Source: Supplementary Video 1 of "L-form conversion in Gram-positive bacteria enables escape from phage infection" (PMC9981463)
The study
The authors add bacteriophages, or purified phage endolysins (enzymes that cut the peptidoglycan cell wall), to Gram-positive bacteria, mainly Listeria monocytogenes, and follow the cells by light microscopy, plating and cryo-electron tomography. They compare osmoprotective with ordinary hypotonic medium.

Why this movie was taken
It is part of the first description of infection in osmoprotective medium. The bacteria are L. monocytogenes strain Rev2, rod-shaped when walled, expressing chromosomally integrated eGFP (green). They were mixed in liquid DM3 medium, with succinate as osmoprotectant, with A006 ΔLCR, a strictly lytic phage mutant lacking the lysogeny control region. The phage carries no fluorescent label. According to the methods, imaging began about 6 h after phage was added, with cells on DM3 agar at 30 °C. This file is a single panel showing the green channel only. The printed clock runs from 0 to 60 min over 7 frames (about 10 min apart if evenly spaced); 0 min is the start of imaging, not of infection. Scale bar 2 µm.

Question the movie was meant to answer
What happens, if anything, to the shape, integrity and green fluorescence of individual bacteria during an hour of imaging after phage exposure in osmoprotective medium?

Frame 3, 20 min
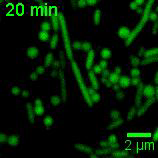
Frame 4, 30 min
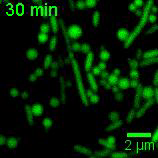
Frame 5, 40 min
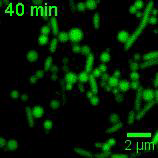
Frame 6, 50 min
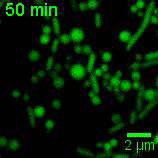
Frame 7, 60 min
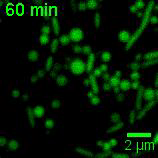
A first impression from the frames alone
Most touching spheres stay separate, but the bodies from the lower chain segment become one within 10 min. Seen: the two bright bodies and small neighbour at the lower segment's site at 40 min are replaced at 50 min by one sphere of about 1.3 µm with most of their summed eGFP. The sphere pair from the upper segment (about 1.2 and 0.85 µm) also touches or nearly touches from 40 to 60 min but stays two bodies. Several older pairs near the short rods and at the left of the field also stay separate all hour. Inference: contact alone does not make these cells merge. The lower bodies were probably lobes of one cytoplasm still joined by a neck, with the smaller draining into the larger, whereas the stable pairs have sealed membranes or keep wall material between them. The unmerged pairs act as an internal control. True fusion would matter more, because it could mix genomes or carry phage into uninfected cytoplasm.

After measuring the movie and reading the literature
One cell's blobs became one; neighbours stayed apart
In one Listeria rod losing its wall during phage exposure, two bright blobs and a small one were replaced within ten minutes by a single round cell with about their combined green protein, while the six other touching or nearly touching pairs that could be followed cleanly stayed separate; why this one joined was not tested.

The cause of this event cannot be tested in this file: there is one colour, no depth and one frame per ten minutes. What can be tested is whether the joining happened and whether neighbours did the same.

At 30 min the lower member of a two-cell Listeria chain is a rod. At 40 min two bright round bodies and a small one lie at its site; at 50 and 60 min there is one large sphere. After correcting for the fading of five untouched cells, it carries 0.92 of the three bodies' eGFP, 1.10 of the two large ones, and more than twice either alone. One body simply leaving or bursting does not fit. The small third body is within the error. Published phase contrast shows the same start and end.

The contrast with neighbours holds, in small numbers: six of six cleanly followed pairs stayed two bodies, seven with one judged by eye; another could not be followed. One is the new pair from the upper segment, whose small partner matches the residue left when its large sphere came out (10.6k, then 11.8k counts). So contact was not sufficient in these pairs, although they differ in age and perhaps in leftover wall.

The first reader's explanation is lobes joined by a neck. It remains the likeliest, about 65%, but several measurements do not favour it. The bodies that joined were no closer than the upper pair that did not. Fitted volume rose 22%, and signal on leaving the rod rose by up to 1.25 times, so exact budgets are not possible. Shared origin is also not enough. In Video 4a, one rod became two touching spheres that were still two at the end, and a long two-cell rod left several separate bodies; only one of three conversions followed there consolidated. With Video 1's two segments, that is two of five.

The positive precedent is one cell, seen in 4a and in its apparent close-up 4b. A sphere and residual rod look like two bodies for about half a minute, then the rod opens into the sphere through a visible neck within seconds, and the snapped-off remnant stays separate. Ten-minute sampling would record that as two bodies, then one. It was caused by purified endolysin, not phage.

The paper describes blebs connected until scission and prints this event unmarked, without discussing re-joining. Earlier Listeria work showed hidden links between growing L-forms; induced L-form fusion in another genus was rare. What is left is one example of a known kind. Fusion of sealed sisters stays open at about 20%.

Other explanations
(a) True fusion of two sealed wall-less bodies, about 22%. For: resolved as separate at 40 min; L-forms can fuse. Against: 0 of 6 followed pairs fused in up to an hour, and two touching sister spheres in 4a stayed two for about 8.5 min; induced Kitasatospora L-form fusion about 1 in 100,000 by double selection (other genus, an underestimate by its authors).
(b) One body lysed or left and the other swelled, about 6%. Against: the sphere has 2.1-2.3 times either body's fading-corrected signal; the newly appearing dim sphere (8.3k counts) replaces a dim rod (8.4k) also seen in phase contrast.
(c) Overlap in depth, about 5%. Against: one round profile in two frames and one large disc in phase contrast at 60 min. No z-stack exists.
(d) Re-joining through a membrane strand, as known in growing Listeria L-forms, cannot be told from the main reading and is counted within it.
(e) Splice, saturation or drift, under 2%: neighbours persist, maxima 248 and 214 in frames 5 and 6, drift about 2 px.

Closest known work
Nearest, opened in passages: PMC5123018, Listeria L-forms linked by thin GFP-filled strands that retract and exchange cytoplasm, shown by bleaching. Same: hidden links between seemingly separate bodies. Differs: growing L-forms; no collapse of newly extruded bodies into one in the passages read.
PMC9981463 (source, opened): same movie; extrusion, filling, scission. Differs: no re-joining.
PMC9430406 (opened, passages): induced two-colour L-form fusion in Kitasatospora, about 1 per 100,000. Differs: induced, other genus, no phage.
PMC5589764 (opened, passages): endolysin holes and membrane extrusion in B. subtilis, also in neighbours. Differs: vesicles, no re-joining.
PMC4834629 (abstract only): explosive lysis and vesicles in Pseudomonas.
Left as new: one example of newly extruded bodies becoming one while neighbours did not; mechanism open.

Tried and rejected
Gap or valley depth as evidence of a neck: came out against it.
Shared origin as a predictor of joining: came out against it, 2 of 5 conversions.
Exact rod-to-sphere mass balance: fails by up to 1.25 times, so used only between round bodies.
Volume conservation from radii: r-cubed sum 246 against 301, a 22% rise, against simple volume-conserving joining if taken at face value; radii of small blurred bodies and the optical section are uncertain.
New dim sphere as the lost left body: rejected by brightness and phase contrast.
Threshold areas in Video 4b: unreliable through contrast drift, read by eye. Counting 4a and 4b as independent: rejected, apparently the same cell.
Two small pairs: tracking failed in some frames.

